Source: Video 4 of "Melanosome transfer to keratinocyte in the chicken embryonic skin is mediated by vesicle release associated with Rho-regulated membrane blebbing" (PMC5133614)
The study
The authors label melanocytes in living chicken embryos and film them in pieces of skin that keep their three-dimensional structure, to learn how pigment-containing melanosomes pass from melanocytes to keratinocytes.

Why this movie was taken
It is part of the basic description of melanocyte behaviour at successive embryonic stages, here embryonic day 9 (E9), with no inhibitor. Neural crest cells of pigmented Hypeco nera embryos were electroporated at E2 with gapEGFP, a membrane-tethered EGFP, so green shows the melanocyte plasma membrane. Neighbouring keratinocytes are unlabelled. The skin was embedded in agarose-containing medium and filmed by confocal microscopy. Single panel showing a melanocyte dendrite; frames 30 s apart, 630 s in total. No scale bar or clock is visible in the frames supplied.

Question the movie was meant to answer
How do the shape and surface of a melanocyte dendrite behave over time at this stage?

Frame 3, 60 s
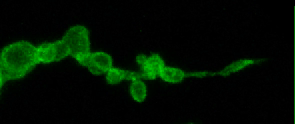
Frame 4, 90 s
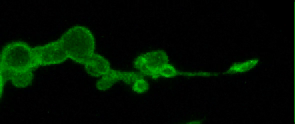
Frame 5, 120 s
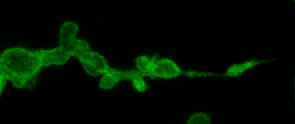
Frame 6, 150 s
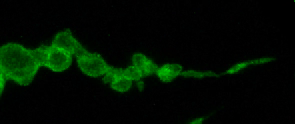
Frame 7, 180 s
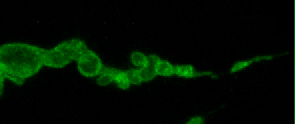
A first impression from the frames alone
Two retraction behaviours: slow shrinkage with brightening for small necked blebs, collapse within 30 s for broad lobes. Seen: one underside bleb shrinks at every step from 60 to 150 s and is gone at 180 s. A second, at a neighbouring site, goes from large oval (420 s) to compact lobe (450 s), narrow lobe (480 s), bright nub (510 s) and stub (540 s). Both gain gapEGFP signal as they shrink. Broad lobes, such as the dome at 210-240 s and the underside sphere at 450-480 s, disappear in one interval without clear brightening. The notes follow the first case but do not pair it with the second. Inference: a narrow neck may resist outflow, leaving a slow actomyosin-driven squeeze that crowds the membrane, while a wide base allows quick drainage into neighbours. Neck width would then set the time a bleb spends exposed to keratinocytes.

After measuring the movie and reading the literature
Melanocyte blebs shrink variably; neck rule unsupported
On one living chick pigment-cell branch, one membrane bubble clearly brightened for a minute as it shrank, but in twelve compared bubbles neck width did not predict how fast they shrank, so two distinct kinds of retraction are not shown.

At embryonic day 9 the chick melanocyte dendrite is covered with blebs that swell and withdraw. The first reader proposed two modes: narrow-necked distal blebs that shrink slowly and brighten, and broad lobes that collapse within one 30 s frame. The deciding test came out against the rule: in 12 events on one dendrite, neck width did not predict the area left after 30 s (rho 0.13, p 0.68; relative neck rho 0.33, p 0.29). The mechanism, outflow resistance against an actomyosin squeeze, cannot be tested here.

One of the two slow cases holds. The underside bleb peaking at 60 s shrinks from 338 to 257, 188 and 74 pixels, and its mean signal rises from 88 to 117 grey levels by 120 s while total signal falls only 25%. Box and threshold jitter do not explain this. It then dims to 53, and most of its signal is lost in one final interval.

The second case is weak. At 420 s it is broad-based (23 of 26 pixels), half its area goes in the first interval, and then it grows slightly. Raw brightness stays flat, although relative to the fading cell it rises by about 14-20%, in the reader's favour.

Other blebs cross the categories. A broad dome from 90 s shrinks over three steps; the bleb at 570 s, with the tightest relative neck at the lower threshold, partly shrinks and swells again. A finger at 300 s vanishes in one interval, though its neck equals that of case 1 only at that threshold. Blebs gone by the next frame cannot reveal whether they brightened.

Some evidence cuts against a purely ordinary reading: 5 of 5 distal events keep at least 0.48 of their area and brighten, against 2 of 7 and 3 of 7 proximal ones. The area difference is not significant (p 0.11), events were hand-chosen (three of 15 entries omitted), and boxes include some shaft.

The E9 control offers no isolated bleb. Two pre-drug blebs in Video 8 shrink without brightening (approximate).

The source paper already shows case 1 in Figure 2e without the bright stages, and reports no neck or timing measurements in the text read. The nearest paper opened, PMC4632591, gives retraction as 1-2 min and models membrane wrinkling. Case 1 fits that standard cycle. What remains is one case of membrane signal rising in a shrinking melanocyte bleb; crumpling is inferred, and effects on keratinocytes were not examined.

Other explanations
1) Neck resistance sets retraction time (reader), about 5%. For: case 1 has a neck and is slow. Against: rho 0.13 in 12 events, a slow broad dome, a broad-based case 2, and a fast finger (weaker, threshold-dependent). 
2) Distal blebs retract more slowly, not because of the neck, about 15%. For: 5 of 5 distal v 2 of 7 proximal keep more than 0.45 of area. Against: p 0.11, one dendrite, unequal shaft baselines, selected events. 
3) Focus and projection create part of the pattern (can coexist with any of these; contributes about 30%). For: no Z-stack is stated for Video 4; small blebs are mostly rim; the sudden dimming of case 1 at 150 s could be loss from the plane. Against: case 1 stands clear of the shaft at 90-120 s and total signal falls far less than area. 
4) Several short blebs at one site read as one: about 50% for case 2 (non-monotone area, moving lobe), about 15% for case 1. Not decidable at 30 s. 
5) Case 1 is pinched off rather than withdrawn: about 5%; the 150 s stub is almost separate in outline, but the paper places vesicle release later (E10-E12).

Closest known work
Nearest: PMC4632591 (opened), model of bleb retraction: expansion 10-30 s, retraction 1-2 min, starting from a small-necked bleb, with membrane wrinkling if cortex shrinks faster than membrane. Same: slow retraction with excess membrane. Differs: theory, no comparison of neck widths, no melanocytes. What is left as new: only one measured case of membrane signal rising in a shrinking melanocyte bleb. 
PMC7817837 (opened): in DLD1 cells expansion is much faster than retraction and cytoplasm is less fluid in retracting blebs; no match for 'neck'. 
PMC3989058 (opened): review; cortex contraction drives retraction; neck discussed for membrane supply in growth. 
PMC8253594 (abstract only): cofilin-1 at leader bleb necks in melanoma. 
PMC5133614 (source, opened): Figure 2e shows the same bleb.

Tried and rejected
Bleaching, saturation and repeated frames as the cause of case 1 brightening: rejected. Box and threshold choice: case 1 robust to jitter. Neck width, neck/max and peak area as predictors of 30 s loss or brightness change: no relation in 12 events. Isolated blebs in the 10 s E9 control: none suitable. Video 8 pre-drug: no brightening, approximate. Not done, call budget used: repeating the 12-event test with all 15 entries and one threshold, and a drift-corrected Video 8 trace. Eight literature searches gave no paper relating neck width to retraction time; that is a limit of this search.

